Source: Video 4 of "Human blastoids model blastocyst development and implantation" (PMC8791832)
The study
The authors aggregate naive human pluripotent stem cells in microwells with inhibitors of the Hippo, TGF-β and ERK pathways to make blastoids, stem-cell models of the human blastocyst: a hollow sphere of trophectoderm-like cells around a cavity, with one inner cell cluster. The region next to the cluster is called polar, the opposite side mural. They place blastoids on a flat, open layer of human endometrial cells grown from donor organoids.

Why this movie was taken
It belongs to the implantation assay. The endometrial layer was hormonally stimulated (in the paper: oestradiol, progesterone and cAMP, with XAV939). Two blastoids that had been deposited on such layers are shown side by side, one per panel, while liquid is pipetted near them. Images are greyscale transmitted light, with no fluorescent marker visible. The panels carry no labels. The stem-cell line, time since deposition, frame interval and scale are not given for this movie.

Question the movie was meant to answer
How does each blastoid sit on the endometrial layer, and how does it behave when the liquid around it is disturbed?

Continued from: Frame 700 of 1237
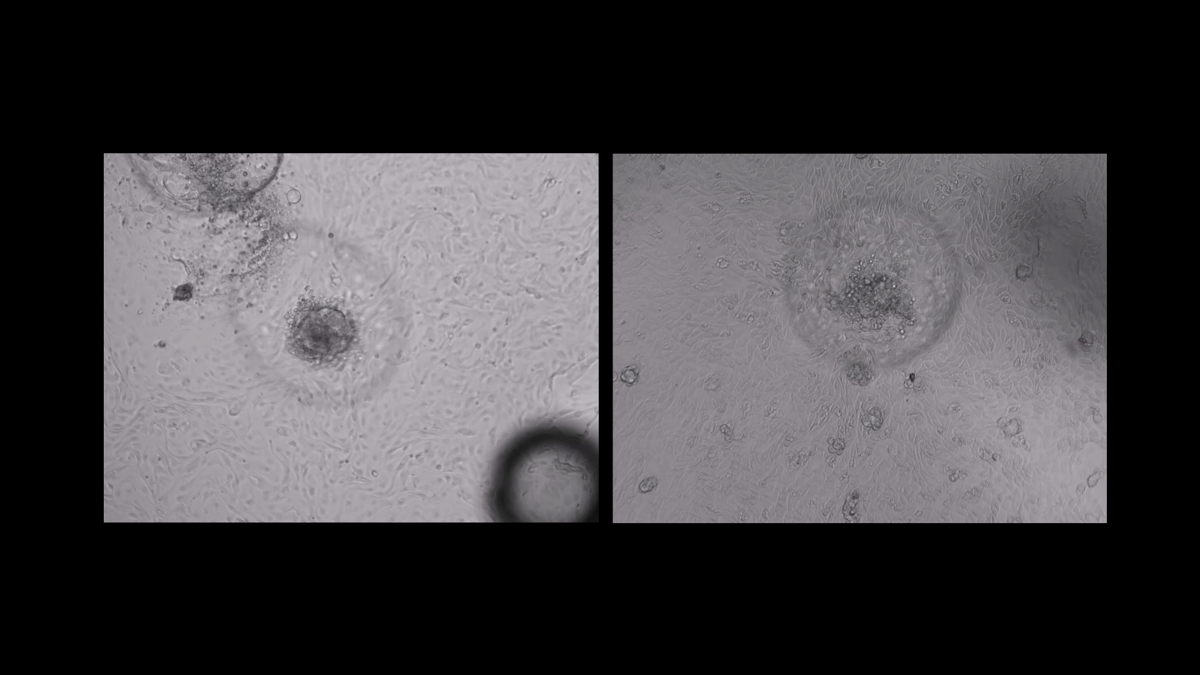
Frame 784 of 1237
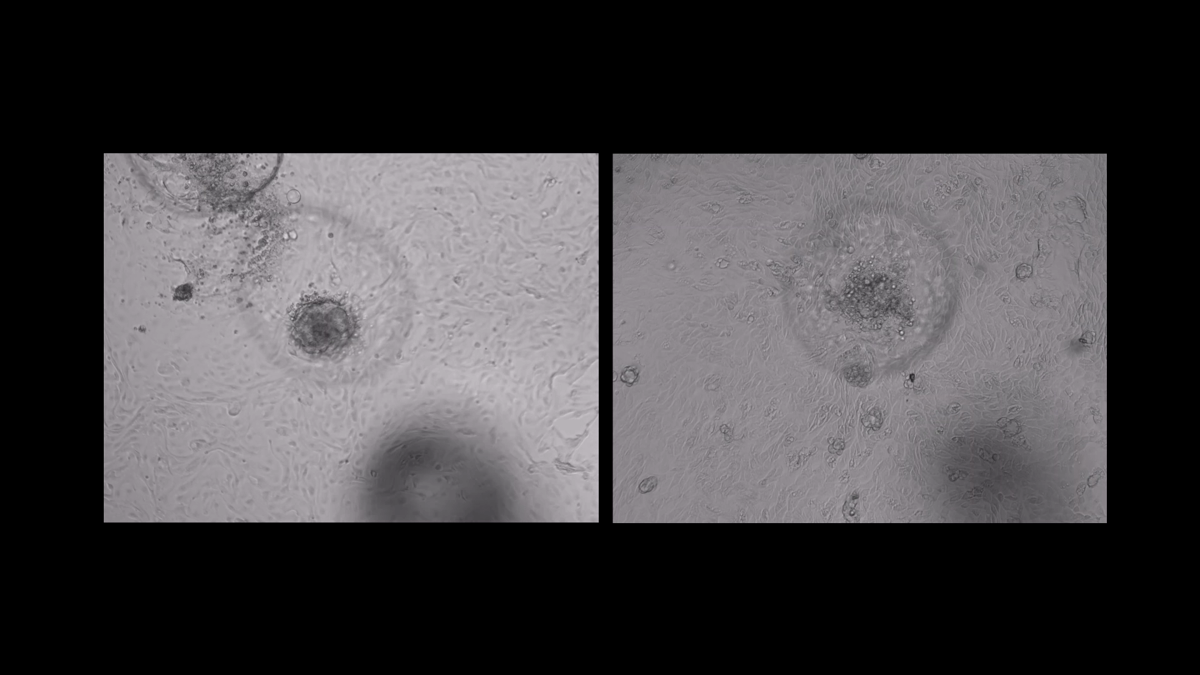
The left blastoid's polar side holds through faster and larger reversals, while its fluid-filled cavity lags, swings and tilts above it. The cavity lurches toward the pipette until the cluster lies near its trailing wall, snaps back well beyond the cluster, then drifts slowly back until it sits almost over its base. A second snap then throws it away from the pipette. The cluster follows by about a third each time and returns to nearly the same endometrial cells, as expected of a compliant polar contact. The loose particle jumps away from the pipette with the last snap, so expelled liquid drives it. The slow return, largely with the pipette out of view, could be elastic recoil or weak suction.

The right blastoid tilts along two axes. With the pipette on one side its body twice leans over the rim clump and recovers; once the pipette has moved round, it leans quickly the other way, baring the clump, and rights itself although the pipette remains close. Its cluster does not measurably move, so its low contact acts as a fixed pivot rather than a one-way hinge; weight could still help to right it.

Neither vesicle deflates, and the now uncovered endometrial gap shows no further peeling.

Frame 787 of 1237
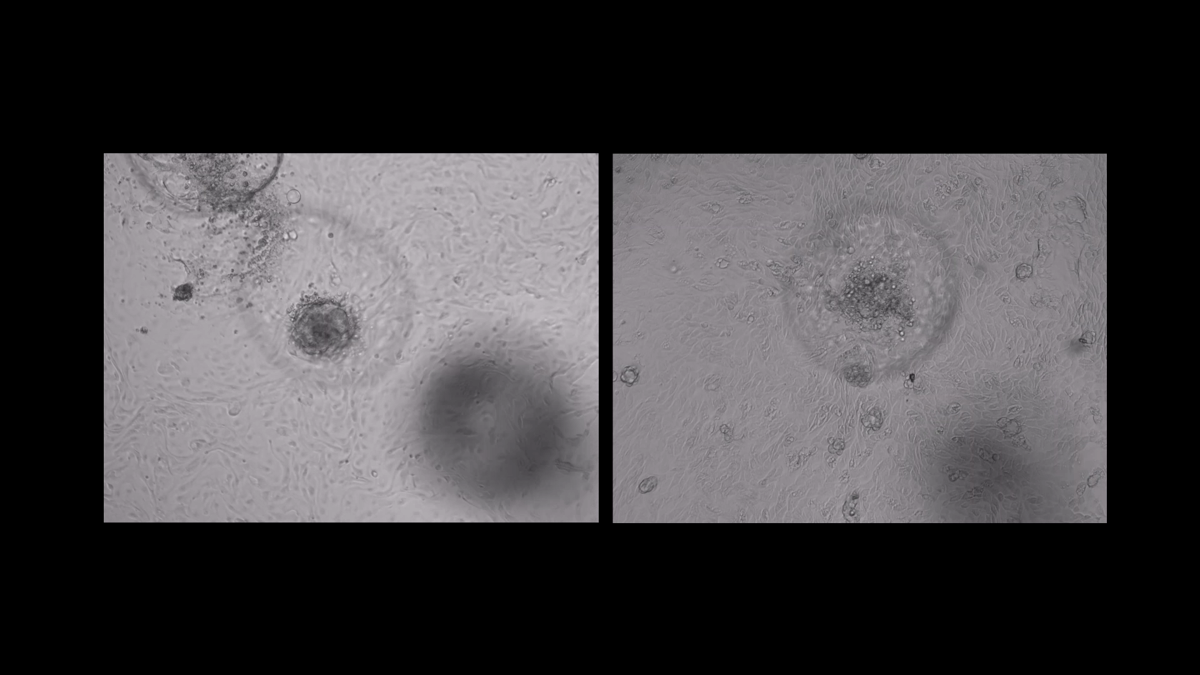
Neither blastoid visibly changes posture much over these three frames. The left one's cavity remains leaning away from the pipette after the last snap, and its cluster stays over the same endometrial cells, with at most a slight drift of both toward the pipette. The loose particle creeps the same way, so weak return flow could explain this as well as the start of elastic recoil at the polar contact.

The pipette itself moves quickly across the sheet to the torn region, yet the vesicle barely responds. Moving the tip therefore seems to exert little drag at this distance, which supports the earlier view that expelled and aspirated liquid drives the large swings.

The endometrial strands and gap edge still visible through the pipette's shadow stay in place, so those remaining attachments hold. The right blastoid rests upright over its cluster and rim clump, and neither epithelium shows any sign of leaking.

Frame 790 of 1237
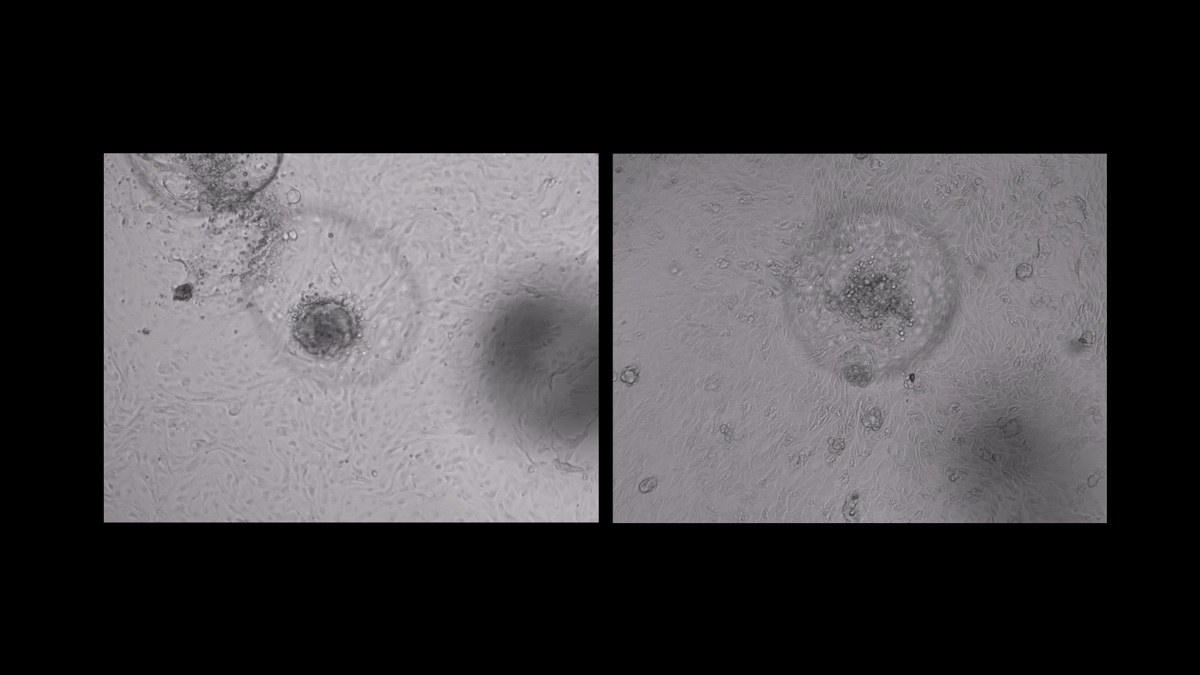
The left blastoid has begun returning slowly over its held base. The cavity, left leaning away from the pipette by the last snap, drifts a few percent of its width back toward the pipette side, uncovering a little of the debris beside the neighbouring structure. Its cluster follows by about a third and stays over the same endometrial cells. This makes the slight drift of the last note clearer, but the loose particle creeps the same way, so weak return flow still explains it as well as elastic recoil at a polar contact. The return continues while the pipette shifts farther from the blastoid, so if flow is the cause, it needs little force to tilt the vesicle.

The endometrial gap emerges from the pipette's shadow with its edge and bridging strands where they were, so those cells' remaining attachments hold. The right blastoid does not visibly move, and both vesicles keep their size, giving no sign of leakage.

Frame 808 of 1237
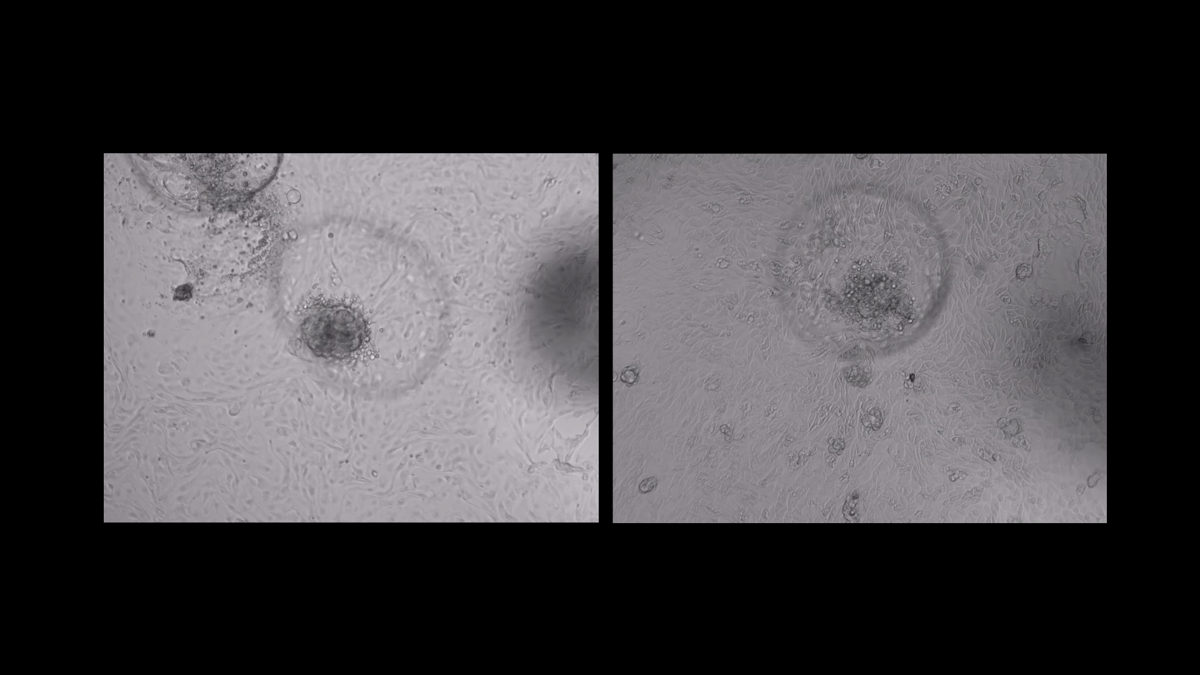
The left blastoid's slow return has become a lean toward the pipette over a base that still holds. Its cavity moves by about a sixth of its width, faster at first and then slowing almost to a stop, and uncovers the debris. The cluster follows by about a third, over nearly the same endometrial cells, and ends near the trailing wall. The slowing resembles a relaxing elastic contact, but the loose particle creeps the same way and the cavity leans past its cluster, so weak suction, balanced by the polar contact or by weight, explains this better than recoil alone.

The right blastoid stays still, then abruptly leans away from the pipette and bares the rim clump. It holds this lean and has only begun to recover as the pipette moves off. Its cluster barely moves, which strengthens the case for a low contact without excluding weight.

Neither vesicle shrinks, and the endometrial gap, clearing the pipette's shadow, keeps its edge and strands.

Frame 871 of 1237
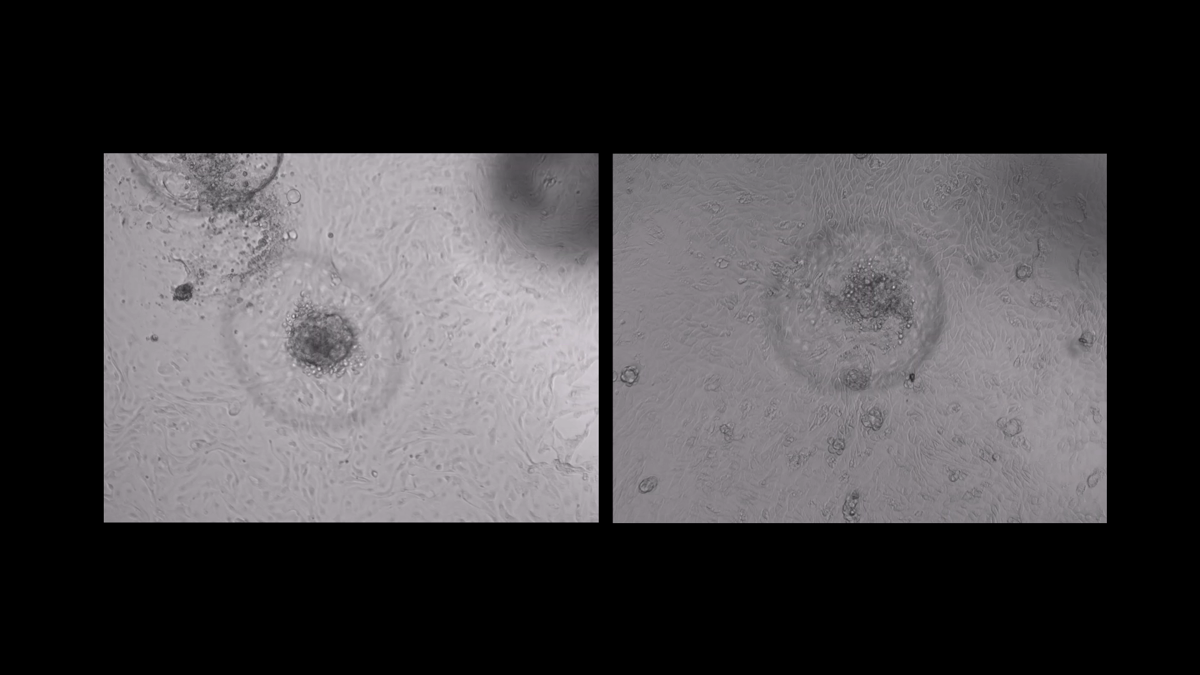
The left blastoid's polar side holds while flow tilts the cavity along a new axis. The cavity snaps away from the pipette over the debris, drifts back and leans toward it, then snaps away again once the pipette has moved round to another side. This second snap points away from the pipette's new position, and a partial return then leaves the cavity almost over its cluster. The cluster follows by only about a quarter to a third and stays over nearly the same endometrial cells. Its fringe of rounded cells shifts between sides, fitting a cluster that tilts with the vesicle over a low pivot rather than slides.

The right blastoid again tilts in more than one direction. It first rights itself, leans away from the pipette and back, then swings over the rim clump as the pipette changes side. Its cluster hardly moves, so its low contact keeps working as a pivot, though weight could help to restore it.

Both epithelia stay inflated, and the endometrial edge and strands hold.

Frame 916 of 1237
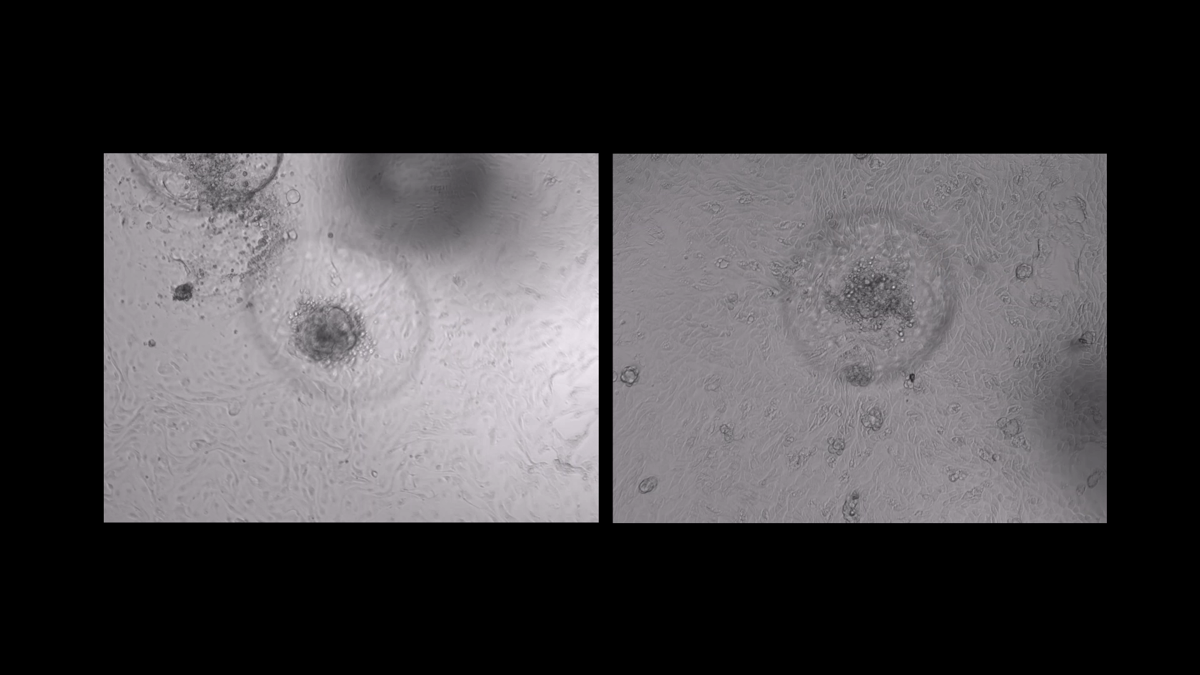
The left blastoid's polar side holds through another full reversal, and flow rather than stored elastic energy seems to drive most of it. The cavity leans well past its cluster toward the pipette, stays there with only a slight sag, then snaps to the far side. It next swings back across its base and leans toward the pipette again. This return gains speed as it crosses the cluster, whereas recoil should slow near rest, so suction explains it better. The loose particle shifts away from the pipette with the snap. The cluster follows by about a quarter to a third and stays over nearly the same endometrial cells, as expected of a low, compliant anchor.

The right blastoid rights itself, leans away over the rim clump, then recovers. The lean turns slightly as the pipette moves round, while its cluster barely moves. Low contact persists, but adhesion and weight remain unseparated.

Both epithelia stay inflated, and the visible endometrial edge and strands hold.

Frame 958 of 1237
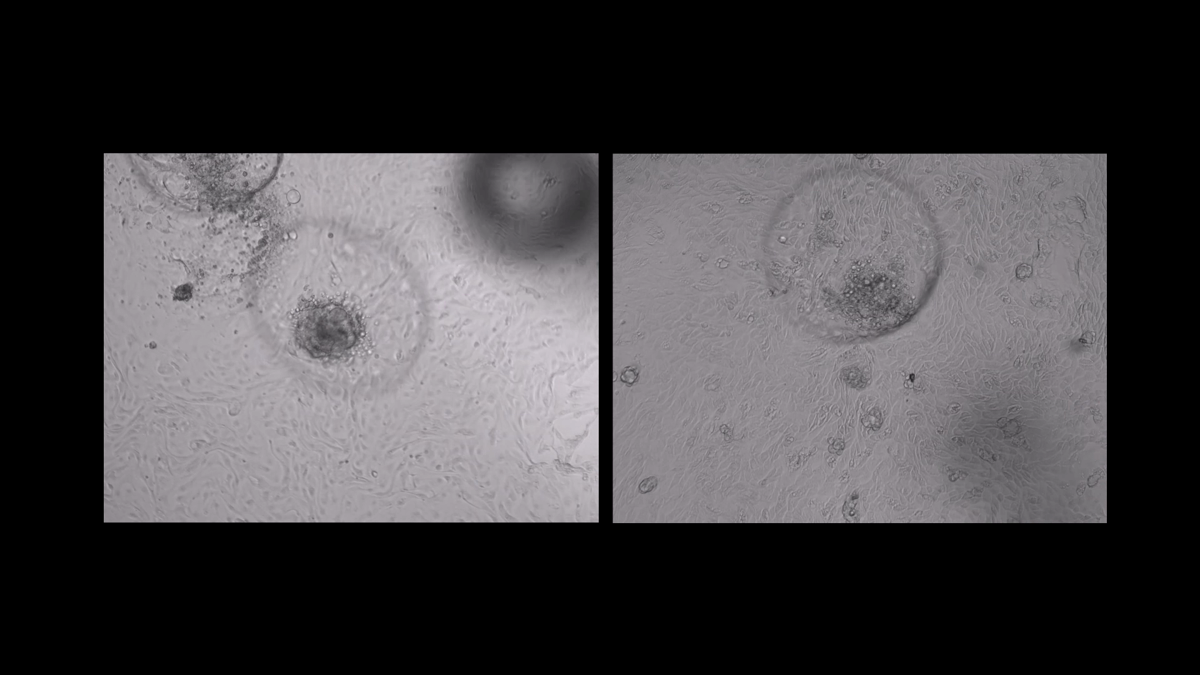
The left blastoid's polar side survives another flow reversal. Its cavity leans a little farther toward the pipette, swings away by over a third of its width, pauses, then crosses back over its cluster and ends leaning toward the pipette. Because it passes beyond the cluster, renewed suction explains this better than recoil alone. The cluster follows by about a quarter to a third and returns to nearly the same endometrial cells, again fitting a low, compliant anchor.

The right blastoid gives two strong responses. It leans away, mostly recovers, then leans again as the pipette moves round, this time along a turned axis and by about a fifth of its width. The rim clump now lies clear of the vesicle, so it cannot be the tether. The cluster does not measurably move and ends near the sharper trailing wall. Rolling on the underside should tilt the cluster and blur its cell pattern, but the pattern stays sharp and in register with the sheet, so this low contact is probably fixed and lets the body tilt freely.

Both epithelia stay inflated, and the visible endometrial gap edge and strands hold.

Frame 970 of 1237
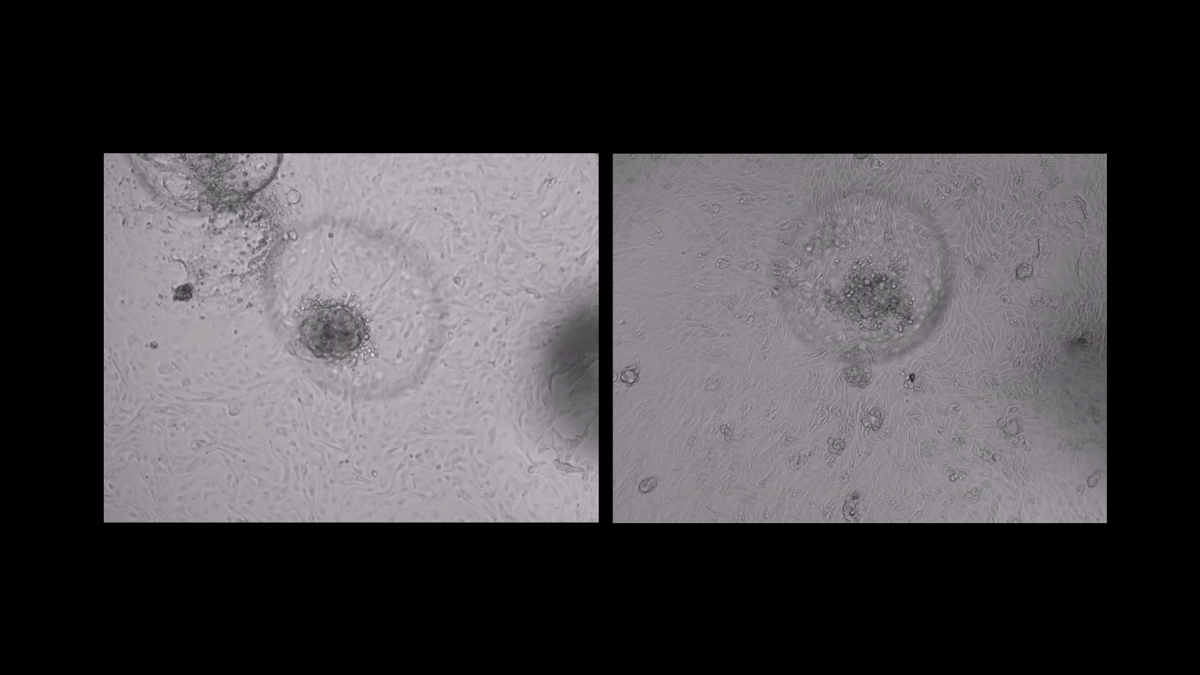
The left blastoid's cavity leans farther toward the pipette, then settles while its polar side holds. It moves by about a tenth of its width early in the interval and then stops, although the pipette keeps travelling round toward the torn region. The cluster follows by about a third over nearly the same endometrial cells. Weak suction balanced by a compliant contact or by weight fits this. The lack of further following again suggests that tip movement alone exerts little drag.

The right blastoid is righting itself from its large lean. Its body comes back gradually until the wall meets the rim clump again, while the cluster barely moves. The trailing wall beside the cluster loses its sharpness, as expected if that wall lifts from the focal plane when the vesicle stands up over a low base. Elastic recoil, weight or suction could each right it.

Both epithelia stay inflated, and the endometrial edge and strands hold as the pipette passes near them.

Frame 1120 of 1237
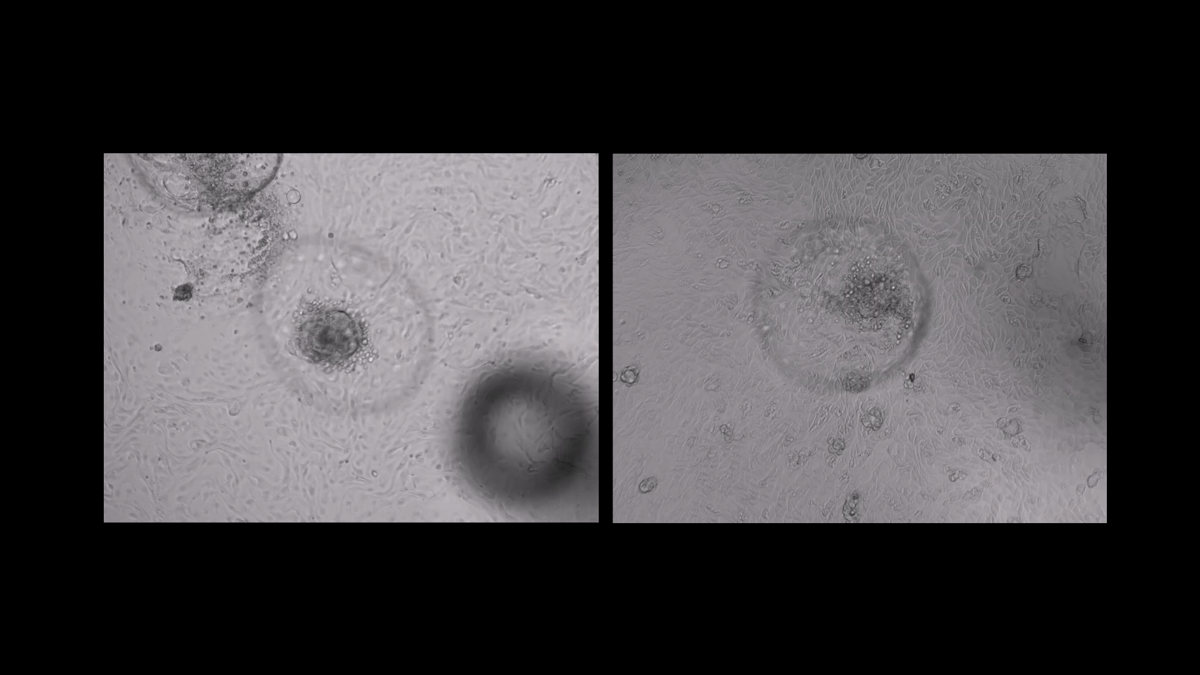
The left blastoid's polar side now acts as a pivot in nearly every direction. Its cavity swings away from the pipette by about a third of its width, comes back slowly across the cluster, and leans far toward the pipette as it moves round and then close to the vesicle. It holds that lean, then is thrown off in the opposite direction by over half its width, one of its largest swings so far, before being drawn quickly back to a small lean. The cluster follows by only about a quarter to a third and ends over nearly the same endometrial cells. Leans both toward and away from the pipette fit suction and expulsion acting on a low, compliant anchor; free rolling would probably have accumulated travel by now.

The right blastoid leans and recovers repeatedly as the pipette moves round it. It tilts sideways by about a fifth of its width, then twice swings off the rim clump and fully bares it, then twice leans over the clump, the last time only partly recovered. Its cluster does not measurably move through leans in different directions, so attachment of the low side becomes likely, with weight or flow perhaps helping it upright.

Both epithelia stay inflated. The endometrial gap, briefly clear of the pipette, shows the same edges and strands.

